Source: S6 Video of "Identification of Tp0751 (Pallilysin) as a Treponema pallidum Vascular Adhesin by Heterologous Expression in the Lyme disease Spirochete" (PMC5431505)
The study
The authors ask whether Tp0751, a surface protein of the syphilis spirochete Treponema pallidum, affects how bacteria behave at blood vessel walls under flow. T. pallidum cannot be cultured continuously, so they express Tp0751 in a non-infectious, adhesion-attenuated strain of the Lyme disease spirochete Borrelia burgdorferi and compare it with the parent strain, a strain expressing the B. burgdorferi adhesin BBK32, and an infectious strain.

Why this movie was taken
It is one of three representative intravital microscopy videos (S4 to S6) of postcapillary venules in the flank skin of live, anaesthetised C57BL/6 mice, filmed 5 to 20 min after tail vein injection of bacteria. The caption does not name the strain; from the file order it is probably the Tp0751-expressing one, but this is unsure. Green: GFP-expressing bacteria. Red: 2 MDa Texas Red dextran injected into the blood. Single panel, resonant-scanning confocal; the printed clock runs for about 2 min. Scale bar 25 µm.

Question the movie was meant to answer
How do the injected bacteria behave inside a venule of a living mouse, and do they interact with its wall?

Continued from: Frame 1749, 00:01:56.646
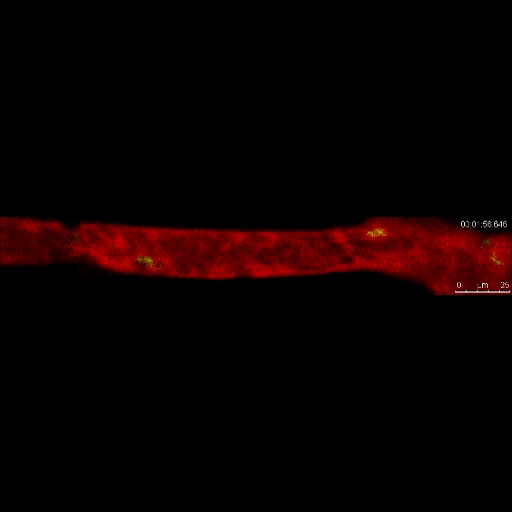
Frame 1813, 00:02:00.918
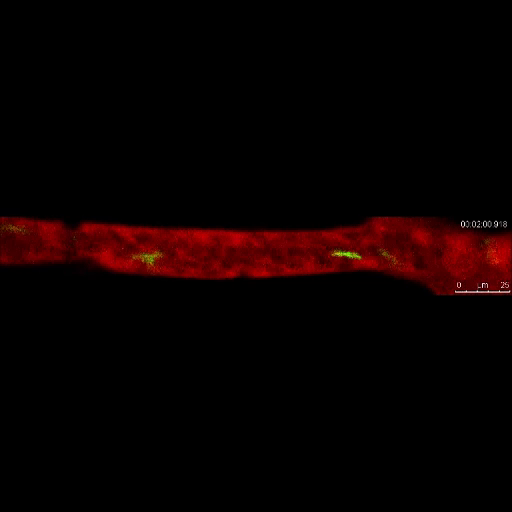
The venule wall still holds all three spirochetes while the blood keeps sweeping others past. The bacterium at the calibre change was gone by 116.9 s, so it did not arrest. Cells in mid-lumen at 117.4, 118.8 and 119.3 s were also gone by the next sampled times.

The third cell, now the brightest, stays within about 1 µm and is held for about 40 s. At 120.9 s it appears Y-shaped and about twice as large. Bacteria near the narrow end at 120.7 s had by then moved on, as expected for free cells, and three other GFP signals are visible at 120.9 s. A passing bacterium therefore probably overlaps or touches the third cell, though its own loose end could have swung out; one moment cannot decide.

The first cell, held about 82 s, is barely above background at its place beside the deep wall indentation, so it has probably not detached but faded or drifted from focus.

The second cell, held about 49 s, loses its hook and blurs. Its body moves roughly 1–2 µm back toward the narrow end while the compact spot beside it stays put. That is against the flow, so steady drag alone cannot explain it; flagellar motion or elastic recoil could. The spot may mark its anchor or a neighbour.

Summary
Blood flows from the narrow end of this postcapillary venule toward its wide segment and delivers spirochetes often. Its endothelium retains the 2 MDa dextran with no visible leak. Most GFP-positive bacteria, and clumps of them, are carried through at roughly 350–500 µm/s and are gone within a fraction of a second, including some close to the wall. At least one, at 23.7–24.5 s, passes much more slowly, as dragging along the wall might look.

Three hold. The first arrests near the narrow end at 38.7 s, stays about 82 s while fading, and creeps about 11 µm downstream. The second holds in the wide segment from 71.6 s to the end, about 49 s. The third appears near the first, by the opposite wall, at about 80.5 s and holds for about 40 s; it brightens strongly from 116 s and is the body that looks Y-shaped at 120.9 s, when another bacterium probably overlaps it. A faint signal at the wide margin from 32.5 to 48.0 s may be a fourth, shorter hold.

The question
Partly answered. Injected bacteria mostly pass freely, but a small minority stay in place while blood-cell shadows rearrange around them. The first spirochete, from 38.7 s, shows the interaction best. Direct wall contact is inferred, because a single optical plane cannot exclude anchoring to a leukocyte or to endothelium above or below it; for the first cell, a leukocyte is a serious alternative. Very brief tethers cannot be separated from passages. In earlier work, Tp0751 gave an adhesion-attenuated *B. burgdorferi* a gain in binding to cultured endothelial cells (PMC5040251), and a non-infectious strain did not associate with mouse skin vessels (PMC2408724), so the holds seen here would fit an expressed adhesin. In the companion video S5, strain also unnamed here, bacteria are visible in about a quarter of the sampled frames and none stays; in S4 bacteria are rare. With one venule each and no strain labels, arrest cannot be attributed to Tp0751.

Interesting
First, the first spirochete may be held on a leukocyte. From 38.7 to about 55 s it curves around a dark body about 5 µm wide that persists while other shadows change, and from about 75 s a wall indentation beside it moves downstream with it (moderate confidence that they are linked, low that it is a leukocyte). Elsewhere, one of two mid-segment indentations creeps about 15 µm to join its fixed neighbour by 54 s, so slow bodies do move along this wall. Labelling leukocytes and endothelium, with and without leukocyte depletion, would test it.

Second, arrested spirochetes creep downstream: the first at about 0.1 µm/s and faster from 72 to 88 s, the second by 7–8 µm between 88 and 100 s before moving 1–3 µm back against the flow. Bond turnover under drag could explain the forward creep, but not the return, which suggests motility or recoil (moderate confidence). Faster imaging of motile and non-motile *flaB* mutants at measured flow rates would separate these.

Third, one end often stays steadier than the other (64.8 and 74.8 s), as earlier work found for stationary *B. burgdorferi* in venules (PMC2408724), although focus shifts can mimic it (moderate confidence). Fast volumetric imaging with labelled endothelium, plus adhesin localisation on the bacterial surface, would show whether anchors are polar.

